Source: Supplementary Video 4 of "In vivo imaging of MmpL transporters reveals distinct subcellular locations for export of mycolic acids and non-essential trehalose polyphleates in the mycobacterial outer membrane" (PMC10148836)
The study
The authors use fluorescence microscopy of living Mycobacterium smegmatis, a rod-shaped bacterium, to ask where in the cell two lipid transporters of the plasma membrane are located. MmpL3 exports mycolic acids, which are essential; MmpL10 exports intermediates of trehalose polyphleates, which are non-essential outer membrane lipids. Wag31, a scaffold for cell wall synthesis proteins, serves as cell cycle marker.

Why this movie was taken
It is a time-lapse of strain PMM223/pNL10Wag, which lacks its own mmpL10 gene and carries a plasmid producing MmpL10 fused to the yellow fluorescent protein mVenus, together with Wag31-mCherry. This movie is a single panel showing only the MmpL10-mVenus signal, in yellow on a dark background; Wag31-mCherry is shown in a companion movie. The cells grow and divide over several cell cycles. There are 43 frames; frame interval, total duration and scale are not given, and no clock or scale bar is seen in the frames provided.

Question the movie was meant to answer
Where in the cell is the MmpL10-mVenus signal, and does its distribution change, and how, as cells grow and divide?

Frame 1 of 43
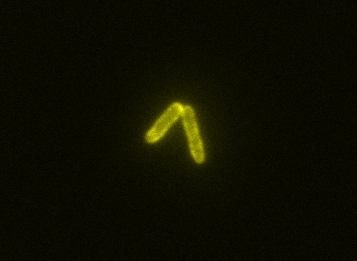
Two short M. smegmatis rods carry MmpL10-mVenus around their whole envelope, and they touch at one end in a V. They are probably sisters: mycobacterial daughters typically snap apart at the septum and stay hinged there, but the division itself was not filmed. If so, the touching ends are the new poles and the free ends the old poles.

Mycobacteria elongate by inserting wall material near their poles, usually faster at the old pole, with Wag31 organising synthesis there and later marking division sites. MmpL3, which supplies mycolic acids to the growing wall, is known from other work to concentrate at poles and septa. MmpL10 sits in the same membrane but exports trehalose polyphleate intermediates, which growth does not require, so it need not follow the elongation machinery. The movie tests whether it does.

At this moment MmpL10 lines the sidewalls as well as the poles, with a dimmer interior, as expected for a membrane protein seen partly in projection. The free pole of the shorter cell is modestly brighter, perhaps a slight polar enrichment. The brightest spot is where the cells touch, but two adjacent membranes add their light there, so it need not mean recruitment. Neither cell shows a septal band.

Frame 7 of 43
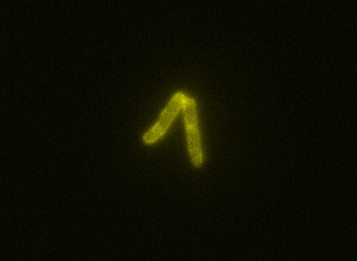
Both rods are elongating, the shorter by about a quarter and the longer by about a fifth, and MmpL10 keeps covering their sidewalls and poles as the envelope grows. The joined ends have moved outward while the free ends shifted little, but without a fixed mark on the wall this does not show which pole inserts more material. The shorter cell has also developed a slight bend nearer its free end, perhaps from uneven growth or resistance at the hinge.

MmpL10 has not built up at the growing poles. The slight brightness at the shorter cell's free pole has largely evened out, so I would no longer read it as stable recruitment. The overall signal is about a tenth dimmer, probably through mVenus bleaching plus dilution into new membrane, and softer focus blurs the outline.

A faint brighter patch now crosses the longer cell, somewhat nearer its joined end than its free end. It is probably an early septal membrane: it is new in this frame, but in the companion movie of these cells Wag31 first gathers at the same place now. No constriction is visible.

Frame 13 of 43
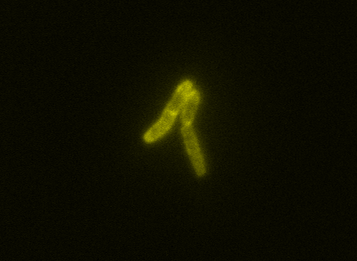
Both cells have built septa, which MmpL10 marks as thin bands while still covering sidewalls and poles, and the longer cell's daughters have probably already separated. Its band was clear at frames 8 and 9, about 40% brighter than the flanking wall. At frame 10 the band almost vanished and the cell lengthened by about 9% in that single frame, against about 2% per frame just before, while its neighbour kept its pace. Newborn mycobacteria are known to jump apart along their axis at separation (PMC6978421), so the septal wall probably split here. A kink then opened over frames 11 to 13 to about 30 degrees, with the daughters still in contact.

The band faded although the division site stayed put, which the companion Wag31 movie confirms. Flat paired septal membranes seen edge-on give a bright line even for an evenly spread protein, and rounding into two domes would weaken it. Brief recruitment and release would look similar. The weaker brightness now back at the kink is probably two abutting poles.

The daughter at the free end is clearly longer, as expected if that end is the faster-growing old pole. The shorter cell formed its band a frame later, near mid-length, and has not separated. Meanwhile the original touching ends have slid alongside each other, so their brightness remains partly overlap.

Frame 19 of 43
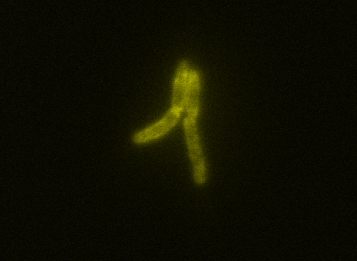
The shorter cell's daughters have now snapped apart into a V as well, and all four daughters are elongating. At frame 14 the cell bent from about 10 to 40 degrees and lengthened by about 12%, all in one frame, and the kink then held. This fits V-snapping: in other work, mycobacterial daughters part when stress breaks the outer wall on one side, leaving a hinge on the other. The break itself is not resolved. The swing laid this cell's inner daughter alongside its neighbour's, and both pairs remain joined at their kinks.

The shorter cell's septal band dropped nearly to sidewall level at the snap, much as the longer cell's band did, then brightness returned at the junction, where two poles abut. A septum losing its flat, doubled membrane would behave like this without any change in MmpL10 itself. The longer cell's junction has meanwhile softened without leaving a lasting bright cap on either new pole, weakening the case for stable recruitment there.

The longer cell's daughters lengthened by just under a third and the shorter cell's by about 40%, which includes the snap. MmpL10 still covers sidewalls and poles, so it keeps pace with the expanding membrane. The bright inner pair probably reflects neighbouring membranes adding their light. The long outer daughter's free end is at most slightly brighter, too weakly to call enrichment.

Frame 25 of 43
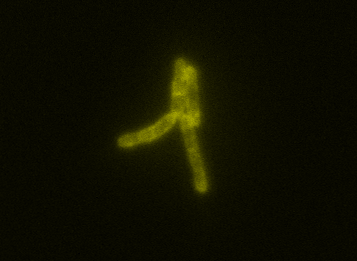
The longer cell's daughters have now visibly parted: early in the interval the inner daughter's new pole became a blunt end, offset from its sister, whose own new pole is tucked against it. This sideways step was abrupt and then held, so the wall link left after the kink has probably given way, though contact remains. In the companion movie, the Wag31 foci of these two new poles separate at the same frame. All four daughters kept elongating, by about 15 to 25%.

MmpL10 still lines sidewalls and poles throughout. The junction brightened as the pole emerged and remains bright, but two poles overlap there, so recruitment is still unproven. The long outer daughter's free end is now about a fifth brighter than its sidewalls, the most polar this cell has looked, but this is not a strong cap and focus could contribute.

The next divisions are starting. A thin band crosses the shorter cell's inner daughter near mid-length, only just visible, and a faint mid-cell band appeared in the long outer daughter but has since weakened. Both are probably young septa, because Wag31 gathers at the same two places in these frames. No constriction is visible yet.

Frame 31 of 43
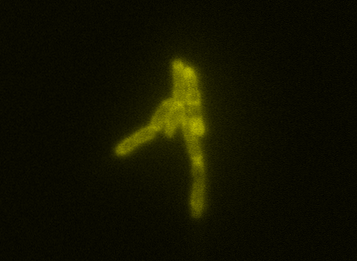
The second round of division is under way, and MmpL10 again brightens the division sites while covering the whole envelope. The long outer daughter probably separated first. At frame 26 it lengthened by about 10% in one frame and bent slightly as its faint band nearly vanished; the bright, persistent patch that followed is therefore probably two abutting poles. The daughters show no gap. The shorter cell's inner daughter lost its thin band by frame 27 with a similar lengthening, so it has probably separated too, though overlap makes this less sure.

In the shorter cell's outer daughter, a mid-cell band grew to about 50% above the flanking wall by frame 28. At frame 29 the cell lengthened by about 10%, a kink formed and most of the band disappeared, which fits another V-snap. Its new poles kept no bright caps. The loss at separation fits paired septal membranes rounding into poles, although brief recruitment would look similar.

The first-round hinge of the shorter cell has also given way. From about frame 27 the outer daughter's new pole swung up beside its sister, whose own blunt new pole slid out the other way. The longer cell's inner daughter now shows a thin band, and Wag31 in the companion movie marks a septum there. Overlap accounts for much of the brightness in the crowded centre.

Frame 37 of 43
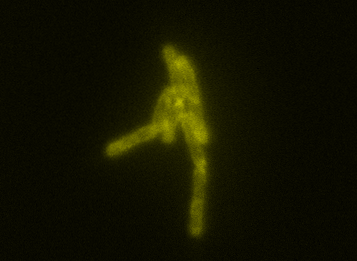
The longer cell's inner daughter has now snapped apart, the main event of this interval. Its thin septal band was clear up to frame 32. At frame 33 the cell lengthened by about 11% and bent by about 25 degrees in one frame, and its band weakened. The free half of its neighbour, the shorter cell's inner daughter, was swung aside in the same frame, so the two crowded cells curve abruptly together. The neighbour probably moved because it lies against the snapping cell, and the bend then slowly relaxed. The brightness that later returned at the division site probably comes from two new poles in contact.

A bright spot among the crowded cells sharpened at frames 32 to 34 and persisted. In the companion movie it coincides with Wag31 at the division site of the shorter cell's inner daughter, so it is probably that cell's septum or paired new poles, brightened by overlapping neighbours.

In the long outer daughter, the patch at the division site has become a crossed mark as the rod bends a little more. This fits two rounded poles pressed together, still without a gap. Its outer half lengthened by about a fifth without a strong cap at the free end.

The inner daughter's first new pole slid farther past its sister, and its compact brightness became more diffuse, which favours overlap over a stable polar pool. MmpL10 still lines the whole envelope.

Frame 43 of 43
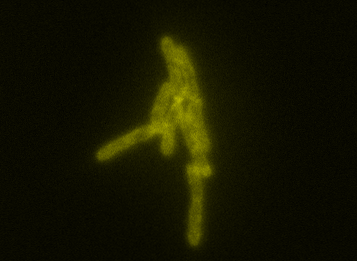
The long outer daughter's halves have now slid visibly apart, and MmpL10 lines both new poles as well as the sidewalls. The junction tilted over several frames, then at frame 42 abruptly became a short crossbar wider than the rod, and held. Two blunt ends now lie side by side, and in the companion movie their Wag31 foci spread apart at the same frame. This is probably a late sideways slip after the wall had already split, as the last link gave way. The crossbar's brightness again coincides with pole overlap.

The shorter cell's inner daughter kept pushing its blunt first new pole past the old hinge, without forming a bright cap. The band beside the persistent central spot became clearer. It lies where the longer cell's inner daughter snapped, so it probably marks that cell's two new poles in contact. Wag31 also gathers at new mid-cell sites in several cells from frame 40, so a third round is beginning, but MmpL10 shows at most faint patches there, as at frame 41 in the outermost cell of the shorter lineage.

Across two division rounds, MmpL10 stays spread along the envelope, brightening at septa and touching poles without lasting enrichment at free poles. This suggests it is not confined to growth zones, though septal recruitment beyond doubled membrane remains possible.

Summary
Mycobacterial rods lengthen by inserting wall near their poles, build a septum, then part when the wall joining the daughters breaks. In frame 1, two rods, probably sisters, carry MmpL10-mVenus around their whole envelope. By frame 7 both have elongated, and a septal patch appears in the longer one. The longer cell probably splits at frame 10, when it lengthens abruptly, and kinks by frame 13; the shorter cell snaps into a V at frame 14. The longer cell's daughters slip apart sideways at frame 20, the shorter cell's from about frame 27. In the second round the long outer daughter probably splits at frame 26, the shorter cell's inner daughter near frame 27 (less certain), the shorter cell's outer daughter at frame 29, and the longer cell's inner daughter at frame 33. The long outer daughter's halves slip apart at frame 42. MmpL10 keeps lining the growing envelope. Its signal per area falls by almost a fifth up to about frame 18, probably from bleaching and dilution, then holds as total signal rises, so the cells probably keep making it.

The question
MmpL10-mVenus lies along the whole cell envelope, sidewalls and poles alike, with a dimmer interior clearest in frame 1. Growth does not change this: well-isolated free poles stay near sidewall brightness, reaching at most about 1.3 times (frame 25). In the companion MmpL3 movie, most measured free poles are about twice as bright as the sidewall, so a polar pool would have been visible. Division adds septal bands up to about 50% brighter than the flanking wall (frames 9 and 28). They fade when the cells separate and leave no lasting caps. The movie therefore answers clearly that MmpL10 is not confined to poles or septa. It answers only partly whether MmpL10 is also recruited to septa, because paired membranes and overlapping poles brighten in the same way. The Wag31 companion movie confirms the division sites but cannot settle this.

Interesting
First, separation seems to have two steps: abrupt lengthening with a kink, then a sideways slip of the new poles 10 to 16 frames later (longer cell, frames 10 and 20; shorter cell, 14 and about 27; long outer daughter, 26 and 42). A wall link may persist after the first break. I am moderately sure; fast phase contrast with a wall label, or mutants lacking septal hydrolases, could test it.

Second, the septal MmpL10 band fades in the frame in which the cell lengthens (frames 10, 14 and 29). The flat double membrane probably rounds into two domes, but recruitment followed by release is possible. The timing is fairly certain, the cause is not. Comparing MmpL10 with a membrane dye or an evenly spread membrane protein, and photobleaching septa, would distinguish them.

Third, the longer cell's two daughters divide about seven frames apart, the outer one first (frames 26 and 33). It began longer and probably kept the faster-growing old pole, which may explain its lead. This is one pair, so my confidence is low; many lineages tracked with Wag31 would test it.

